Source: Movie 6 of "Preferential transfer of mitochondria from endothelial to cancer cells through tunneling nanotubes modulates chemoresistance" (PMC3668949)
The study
The authors co-culture cancer cells with stromal cells (endothelial or mesenchymal stem cells) and ask whether thin membrane connections called tunneling nanotubes (TnTs) form between them, and whether cell contents are exchanged.

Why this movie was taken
It is part of the live-imaging test for exchange of cytoplasmic content. Endothelial cells (E4+ECs) express eGFP (green); OVCAR3 ovarian cancer cells carry no GFP. All cells were stained with Alexa Fluor 594 wheat germ agglutinin (WGA, red), which binds membrane glycoconjugates. Single-panel confocal time-lapse of live cells, 23 frames, clock 00:00:00 to 00:33:00 (hours:minutes:seconds), so about 1.5 min per frame if evenly spaced. A white arrow was added by the authors. No scale bar is visible.

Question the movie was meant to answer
What happens over time at the contacts between the two cell types, and does labelled material move between them, and if so where and in which direction?

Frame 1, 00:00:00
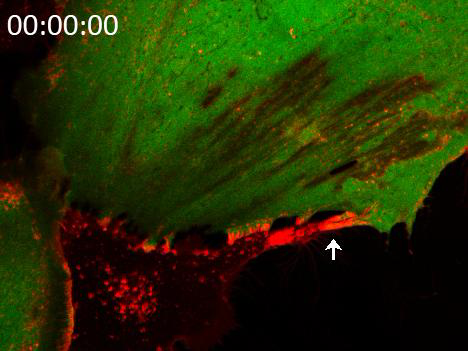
The scene is a contact between stromal and tumour cells. A broadly spread endothelial cell, filled with eGFP, borders a cell without detectable eGFP, presumably the cancer cell. It is more likely MCF7 than OVCAR3, because the 33-min clock suits the paper's 35-min MCF7 recording better than its 1-h OVCAR3 one. A second eGFP-positive endothelial cell flanks it. Cells like these adhere through membrane protrusions and can exchange material by vesicles, by nibbling of membrane, or through nanotubes with continuous cytoplasm. The two labels test different things: eGFP, made only by endothelial cells, reports their cytoplasm, whereas WGA coats membranes of both partners and cannot by itself show who donated them.

At the start, the cells are already joined. Short, WGA-rich bridges span the gap like a comb, and the cancer cell's tapering arm meets the endothelial margin in an intensely stained band at the arrow, probably folded or stacked membrane. Whether any bridge is open inside is unresolved. The cancer cell holds many WGA puncta, clustered in its body and scattered into the arm, probably endocytic vesicles carrying the stain. The endothelial cell has aligned eGFP-poor streaks, perhaps stress fibres or places where the cell is thin, with WGA puncta along some of them. No clear eGFP lies within the cancer cell body, so this is the baseline against which transfer must be judged.

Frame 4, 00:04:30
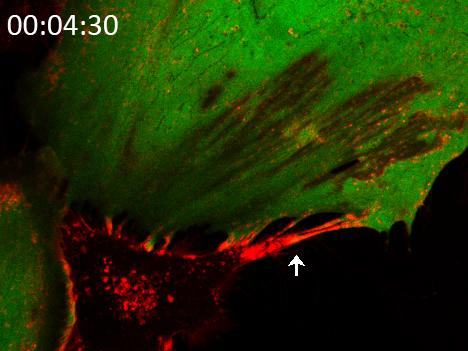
The cancer cell is pulling its arm back while still attached to the endothelial cell, so the contact is being stretched. The dense WGA-rich part of the arm slides steadily toward the cancer cell body, while the endothelial margin hardly moves. The short bridges lean and lengthen, and the broad band splits into thin, straight strands still anchored to the endothelial edge. Actomyosin contraction in the cancer cell probably supplies the force, with adhesions holding the far ends. These strands therefore look more like tethers drawn out of an existing contact than newly extended protrusions.

At the arrow, eGFP and WGA signals coincide on the stretched segment, which shifts with the arm. Endothelial cytoplasm may be drawn out within these strands, but an endothelial process lying against the cancer cell membrane would look the same. The cancer cell body still shows no clear eGFP, so traction on endothelial material is plausible, but transfer is not yet shown.

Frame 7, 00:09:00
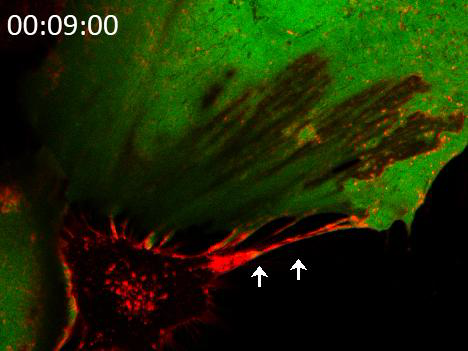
The cancer cell keeps reeling in its arm at a nearly steady pace, and the contact is thinning into a few long tethers. The WGA-dense part travels toward the cell body without breaking up, while the strands' far ends stay anchored at the endothelial corner, so they lengthen by being drawn out. Neighbouring bridges slant further and carry eGFP at their endothelial ends, suggesting that endothelial margin is pulled out with them. Fine WGA-positive fibres along the cancer cell's free edge could be retraction fibres, in keeping with contraction.

The eGFP–WGA overlap has become a small patch at the outer tip of the dense arm and rides inward with it. eGFP also runs along most of the tether behind the patch, falling from the endothelial corner inward, whereas the dense arm beyond the patch has almost none. The tether is therefore largely an endothelial process, or has one lying along it, and the patch is probably its drawn-out end, gripped by the arm. That favours traction over independent flow along a channel. No clear eGFP has reached the cancer cell body.

Thin parts of the endothelial sheet now lose both eGFP and WGA, while eGFP in the thick nuclear region does not fall. This means thinning or a rise of the optical section relative to the cells more than bleaching, and is not evidence of export.

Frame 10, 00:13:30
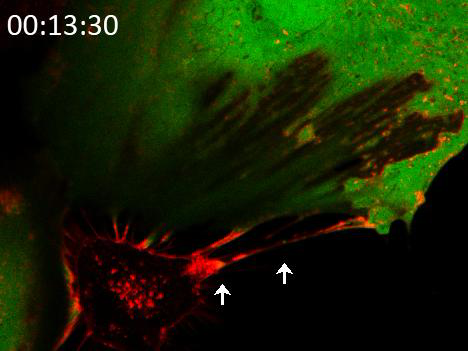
The cancer cell has drawn its arm almost into its body, and the remaining connections are taut and thin. The WGA-dense mass shortens and compacts against the cell edge, the cell's free border retracts slightly, and the nearest bridges gather into one straight bundle, all consistent with continued contraction. Along the main tether, WGA is now uneven: a bright segment trails the arm's tip, followed by a fainter stretch. This suggests membrane is being thinned and beaded by tension.

The eGFP–WGA patch still rides inward at the arm's tip. Midway along the tether, at the second arrow, a small swelling seen by 12:00 has become a distinct eGFP-positive spot as the strand around it fades. It could be a bead of endothelial cytoplasm exposed as the strand thins, or a cargo-filled swelling. It shifts toward the cancer cell at only about half the tip's speed, so stretching of the tether could carry it without active transport. The strand appears unbroken, and no clear eGFP has entered the cancer cell's interior.

The thin front of the endothelial sheet and the flanking endothelial cell fade together in both labels, while the endothelial nucleus stands out more brightly. The two sheets are probably thinning, or the optical section is rising through the culture into thicker parts of the cells. Fading of thin strands must be read with that in mind.

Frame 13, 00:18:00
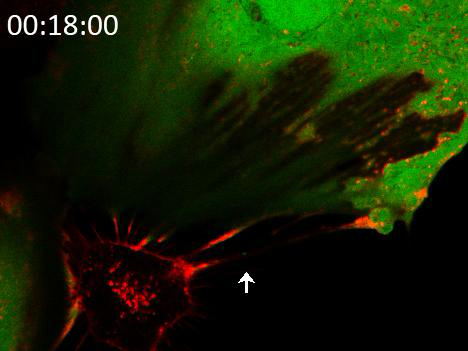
The cancer cell has now taken up nearly all of its arm, and the main tether is thinning sharply while a small eGFP-positive spot travels along it toward the cancer cell. The dense WGA mass shrinks into a corner of the cell edge, and the bright segment that trailed it closes the gap and merges. At the far end, WGA-rich membrane thickens into a wedge on the endothelial corner. Membrane is probably draining to both ends, leaving a middle so faint that its continuity is uncertain, although a strand leaving the optical section would fade in the same way.

The spot speeds up, reaching about twice the speed of the arm's tip, and so gains on it. Stretching between a receding tip and a fixed far end, which was enough before, should not move it faster than the tip. Reeling-in of the strand, slippage or partial release at the endothelial end, or motor-driven transport remain possible. The eGFP–WGA patch reaches the cell edge but fades abruptly, through dispersal or loss of focus; bleaching fits poorly, since thick endothelial regions keep their eGFP. The cell's interior still shows no clear eGFP, so the spot is approaching, not delivered.

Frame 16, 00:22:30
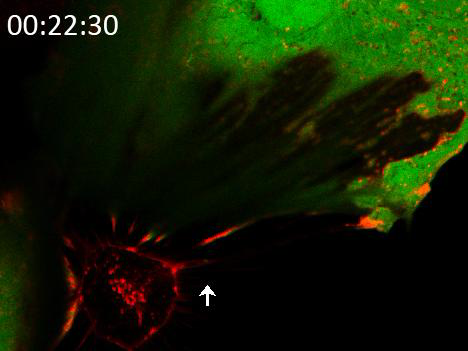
The cancer cell keeps rounding up and losing its hold on the endothelial cell, while the eGFP-positive spot nears its edge but slows. The spot still outpaces the cell corner, which recedes steadily, but its lead shrinks with each step. It now lies, fainter, on the short WGA-positive stub at that corner. Such deceleration would fit a strand recoiling after partial release, or cargo meeting resistance where the strand joins the cell; it does not rule out motor-driven transport.

Beyond the spot, the tether is barely detectable, and the WGA wedge at the endothelial corner loses its tapered tail and becomes compact, as expected if the strand is breaking or thinning below detection. Gaps also open between the cancer cell and several neighbouring bridges, whose WGA-rich segments stay near the endothelial margin, some with eGFP at that end. These contacts probably are failing near the cancer cell. Its interior still shows no clear eGFP, so delivery is unproven.

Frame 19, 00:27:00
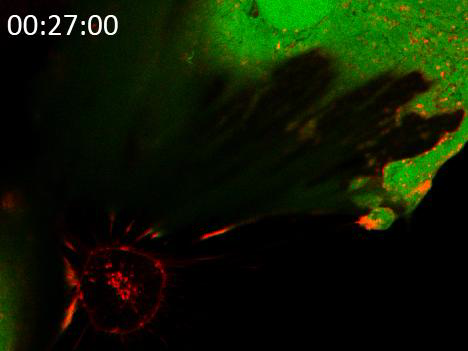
The cancer cell is relaxing into a rounder shape as its main contact with the endothelial corner weakens. Its pointed, WGA-rich corner flattens and spreads into a smooth cortex, as expected if the tether no longer pulls strongly there, although rising cortical contraction could also round it. The lower border draws inward too, so rounding involves more than this contact. A faint WGA strand persists outside without recoiling with the cell, more like a retraction fibre left in place than a freely snapped tether. On the opposite side, the formerly broad contact with the flanking endothelial cell has narrowed to two bright struts converging on one point of the cancer cell. They carry eGFP as well as WGA, so endothelial margin is probably being drawn out there too.

The eGFP spot is lost by 24:00, before any clear eGFP appears inside the cancer cell. It may have entered and become diluted, moved out of focus or faded below detection, so its arrival remains unproven. The negative result is weak: a spot this faint would be hard to pick out among the cell's WGA puncta. At the far end, the endothelial corner rounds into an eGFP-filled lobe capped by WGA-rich membrane, probably also losing tension.

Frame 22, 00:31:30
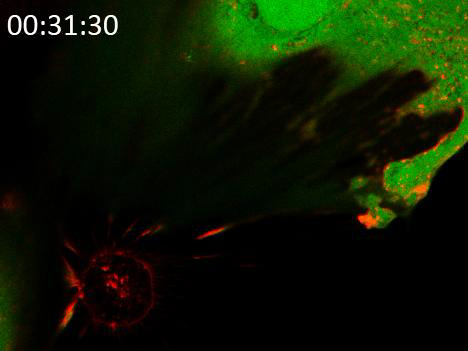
The cancer cell keeps rounding up, but more slowly, and draws toward its one firm attachment, the WGA-rich, eGFP-positive struts to the flanking endothelial cell. Those struts hold their place while the opposite edge moves most and the upper and lower borders also draw inward; the cluster of WGA puncta shifts the same way. Cortical contraction with loss of adhesion would explain this asymmetry, though a cell rising as it rounds would also show a smaller outline in one optical section.

On the released side, the faint WGA strand stays put as the cell recedes, and its stretch nearest the cell fades, leaving short isolated segments. This strengthens the retraction-fibre reading: the remnant is probably membrane still stuck to the substrate, thinning and beading, unless the missing stretches have simply left focus. The neighbouring bridges likewise remain by the endothelial margin. At the far corner, the eGFP-filled lobe shrinks and becomes irregular beneath its WGA-rich cap, probably as slack membrane is remodelled.

The cancer cell's WGA puncta stay clustered without clear eGFP. A small amount could go undetected among them, so this movie so far shows eGFP moving toward the cell, not delivery.

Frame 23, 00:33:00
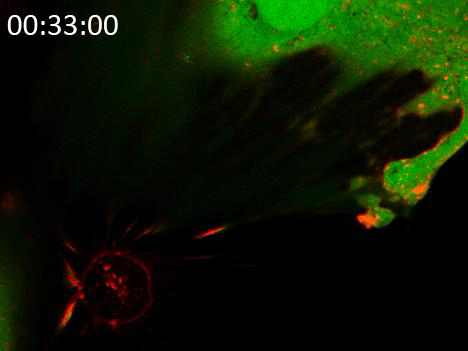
The cancer cell has almost finished rounding, and the system is settling rather than starting a new exchange. Its released border creeps a little further inward, making the outline nearly circular, while the WGA-rich struts still hold the opposite side beside the flanking endothelial cell. This probably reflects residual cortical contraction balanced by that remaining adhesion. The far endothelial lobe and its WGA-rich cap barely change, so that end has little visible pull left on it.

On the released side, WGA along the faint strand is visible nearer the cell again, so the earlier fading there was probably partly focus rather than progressive thinning or breakage.

The cancer cell's WGA puncta shift slightly within the body but still carry no clear eGFP. The movie thus ends having shown eGFP-positive material moving along a tether from the endothelial side toward the cancer cell, with neither entry nor an open channel demonstrated. A small or diluted delivery, or one outside this optical section, would have been missed.

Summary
The cells behave as mechanically coupled partners: contraction of one stretches their shared contacts into thin membrane strands. At 00:00 the eGFP-negative cell, presumably the cancer cell (MCF7 more likely than OVCAR3, judging by recording length and the paper's movie order), already touches the eGFP-filled endothelial cell through short WGA-rich bridges and a dense arm. From 00:00 to 13:30 it pulls in that arm while the far ends stay anchored at the endothelial corner, drawing the contact into long tethers. Actomyosin probably supplies the force. An eGFP–WGA patch rides inward on the arm's tip, with eGFP along most of the tether behind it at 09:00.

A small eGFP-positive spot, a swelling by 12:00 and distinct at 13:30, moves along the main tether toward the cancer cell. It first lags the receding tip, reaches about twice its speed by 18:00, slows near the cell edge by 22:30 and is lost by 24:00. Meanwhile the tether fades, and WGA-rich remnants stay outside the cell. By 33:00 the cancer cell is nearly circular in section, held by eGFP-positive struts beside the flanking endothelial cell, while the endothelial corner has shrunk into irregular lobes.

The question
The movie answers this partly. Existing contacts stretch, thin and largely fail near the cancer cell. eGFP-positive material moves from the endothelial side toward the cancer cell, first as the patch (04:30–18:00), then as the spot on the tether (12:00–22:30). Because only endothelial cells make eGFP, their origin is fairly secure. The mechanism is not: the patch fits traction on an endothelial process, whereas for the spot recoil, reeling-in and motor-driven transport all remain possible.

Delivery is not shown. The spot is last seen outside the cell, and no clear eGFP lies inside at 27:00 or 33:00. This negative is weak, because a spot that faint would be hard to see among the WGA puncta and could leave the optical section. Transfer in the other direction cannot be judged, because WGA labels both partners and the cancer cell has no marker of its own.

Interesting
1. The tethers arise by retraction of a broad contact (00:00–18:00), not by visible outgrowth. Dislodgement of touching cells is a recognised route to nanotubes, beside outgrowth (PMC13237313), and the paper's movie of endothelial cells alone likewise shows a broad contact narrowing into threads. I am fairly confident of the retraction, but not that the strands are open. Membrane dyes of different colours for each cell, local photobleaching of eGFP and electron microscopy would test this.

2. Thin parts of both endothelial cells lose most of their eGFP and WGA (steepest from 04:30 to 13:30), leaving sharp-edged, finger-like dark zones, partly WGA-lined, where eGFP-poor streaks lay at the start. The nucleus does not dim and the thick cytoplasm around it hardly does, so bleaching is not the main cause. The optical section probably rises relative to the cells, or the sheets thin as cytoplasm draws back; both may occur. A rising section would also make the cancer cell look smaller and the strands fainter, though it would not carry the arm sideways. Z-stacks would separate these, and imaging at lower light would reveal phototoxicity.

3. WGA-rich segments persist near the endothelial margin after the cancer cell withdraws, some with eGFP at that end. The cancer cell may leave membrane behind for its neighbour, or these may be endothelial protrusions. Persistence is clear; ownership is unknown. A cancer-specific membrane marker and longer imaging would show who made them and whether they are taken up.

